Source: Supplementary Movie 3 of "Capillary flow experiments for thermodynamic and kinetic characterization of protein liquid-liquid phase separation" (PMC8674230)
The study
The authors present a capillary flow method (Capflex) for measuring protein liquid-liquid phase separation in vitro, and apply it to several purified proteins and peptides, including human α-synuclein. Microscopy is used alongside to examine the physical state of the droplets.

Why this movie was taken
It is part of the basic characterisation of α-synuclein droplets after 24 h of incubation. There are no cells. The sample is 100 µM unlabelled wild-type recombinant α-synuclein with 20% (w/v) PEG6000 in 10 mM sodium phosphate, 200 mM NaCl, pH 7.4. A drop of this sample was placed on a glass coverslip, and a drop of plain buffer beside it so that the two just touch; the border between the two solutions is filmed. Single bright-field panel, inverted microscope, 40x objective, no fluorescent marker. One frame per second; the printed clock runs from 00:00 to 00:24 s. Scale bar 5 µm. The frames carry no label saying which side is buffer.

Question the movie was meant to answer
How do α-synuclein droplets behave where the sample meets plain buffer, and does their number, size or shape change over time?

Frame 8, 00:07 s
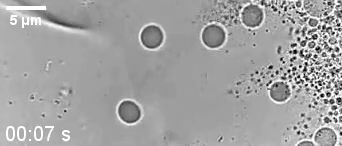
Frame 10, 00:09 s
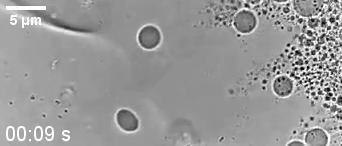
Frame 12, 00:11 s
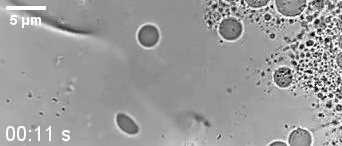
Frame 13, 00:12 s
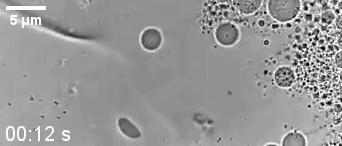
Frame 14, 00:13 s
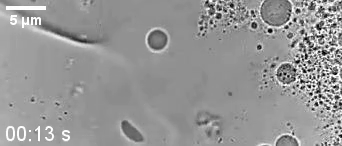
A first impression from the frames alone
Full-sized droplets about 3 µm wide vanish within one second with no visible remnant, twice, at nearly the same place. Seen: one sharp droplet is present in frame 9 and gone in frame 10. Another, apparently with the speckled droplet behind it, is present in frame 13 and gone in frame 14. Neither had shrunk beforehand. By my estimate from the frames, the last positions of the two clear cases lie only about 2-3 µm apart. Other objects move by normal steps across both gaps, so skipped frames are unlikely. The 4 µm droplet does not grow when its neighbours vanish, so it did not absorb them. Later, in frames 18-20, it crosses the same place and survives, which argues against a simple fixed trap on the glass. Inference: sudden wetting into a thin film, bursting, merging with a surface or film out of focus, or a collective jump across the phase boundary. The measured gradual dissolution, about 0.1 µm of diameter per second, is far too slow.

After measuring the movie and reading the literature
Two protein droplets vanish between consecutive frames
In one film of α-synuclein droplets meeting buffer, two of seven large droplets followed, each about 3 µm wide and not shrinking, are missing from the very next frame with no clear trace; the cause is untested, but merging with something outside the focal plane fits somewhat better than dissolving.

The cause is untested: no z-stack, side view, faster recording or second dilution movie exists. What is seen is narrower. Of seven large droplets followed, two are full-sized in one frame and missing from the next. The first (2.9 µm) kept a radius of 11.5-11.75 px for nine frames and was gone in frame 10. The second (2.75 µm) kept 10.75-11.25 px until frame 13 and was gone in frame 14. Their last positions are 2.3 µm apart. A matched template gives about 1 on the visible droplets and under 0.05 a frame later, small but slightly above the empty field. A third loss, the speckled droplet, is not secure.

The two did not go the way the authors describe. A neighbour further into the clear zone shrank slowly, and the droplet marked in Fig. 5d was eroded from one side over many frames. Neither lost droplet shrank first, and no visible neighbour grew, including the 4 µm droplet, which later crossed both sites.

The reading I favour, by inference and at about 45%, is merging with a surface or dense layer out of the focal plane. The sample is an open drop with droplets at several depths, and condensates are known to wet glass (PMC10586374). Against it, no film, ring, flow or growing partner is seen. One dot beside the second droplet kept its path, arguing against spreading over the glass, but it faded and is a single case. Leaving focus intact is the main rival.

Missing time is not fully excluded. Tracked objects take ordinary steps, but frame 9->10 has the largest whole-frame change of any ordinary pair, brightness drops there, and crowd matching is poor at both losses. The frame stamped 00:24 belongs before frame 1. Fig. 5d shows the same field with panels that I matched by hand to about 20 clock seconds but that are labelled 10 s. 'Within one second' should read 'within one frame'.

Both losses can be seen in Fig. 5d, unmarked; the text says droplets 'gradually dissolved'. None of seven flags inspected in the α-synuclein fusion movie was a real loss. In the Ddx4n1 movie, two of seven were one fusion and about three were small droplets lost beside larger ones. With two droplets in one field and a familiar likely cause, this is mainly a caution: a droplet missing at a dilution border has not necessarily dissolved.

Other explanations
1. The droplet left focus intact, carried vertically (about 20%). FOR: flow at a mixing border and several depths; residuals slightly above empty field. AGAINST: edge contrast steady beforehand; no blurred disc after, while defocused debris in frames 9-12 is plainly detected. Needs a jump of many µm in one frame.
2. Unrecorded or dropped time, or an edit (about 15%). FOR: the frame stamped 00:24 is out of order: D1 is at x=193.0 there against 187.75 and 182.0 in frames 1-2, and D2-D4 agree, so it belongs one step before frame 1. By hand matching, Fig. 5d's six panels are close to frames 4, 8, 11, 16, 21 and 24, about 20 clock seconds, but labelled 10 s. The 9->10 whole-frame change and brightness drop are unusually large, and crowd matching is poor at both losses. AGAINST: D1, D3, D5, D6 and one dot take ordinary steps.
3. Sudden dissolution on crossing the phase boundary (about 12%). FOR: this is a dilution border. AGAINST: D1, about 7 µm further into the clear zone, shrank only from radius 11.75 to 9.0 px over frames 6-19; D4 was eroded over about 13 frames; submicron droplets by the sites survived.
4. Bursting (about 5%). AGAINST: no fragments. A gas bubble is unlikely, since the similar-looking D4 bends into a crescent, implying low surface tension.
5. Merging with the visible 4 µm neighbour (under 3%): its size is unchanged.

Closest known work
Nearest, opened in passages: PMC10586374. Macromolecular condensates wet and spread on microscope slides, crowding strengthens adhesion, and BSA droplets lowered onto PEG-silane "immediately wetted the surface". Same: sudden loss of the free spherical state on contact. Different: contact is shown directly, wetted droplets stay put, no dilution border, not α-synuclein. What is left as new is small: an abrupt loss without visible remnant at a dilution border, in two droplets, cause unknown.
PMC10275875 (opened in passages): vacuole popping in enzyme-treated DNA droplets makes the droplet jump; the droplet survives.
PMC7566631 (not opened, abstract opening only): pressure-jump kinetics of condensate formation and dissolution; single-droplet loss not mentioned there.
PMC12232295 (not opened, abstract opening only): α-synuclein controls wetting in multiphase coacervates; a different role.
My nine title-and-abstract searches returned no paper on sudden single-droplet loss at a dilution border; that is a limited search.

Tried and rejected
Visible neighbour absorbing the lost droplet: no size change. Low-contrast ghost, sharp or blurred: near but slightly above the empty field. Crowd displacement by block matching: correlations at the losses too poor to use (0.21, 0.25), which is itself a mild point against an undisturbed crowd. A wedge jump at 13->14 in one block match (8,5 px) was not seen in tip position (96 to 99 px). Automated search for losses in other movies: too error-prone to give a rate. One call gave no output and was rerun (27, 34). The 'clear third loss' of the speckled droplet was dropped. In this revision: the count 2 of 7 was added, contrary measurements were added, the Movie 1 wording was corrected, and the leading probability was lowered.

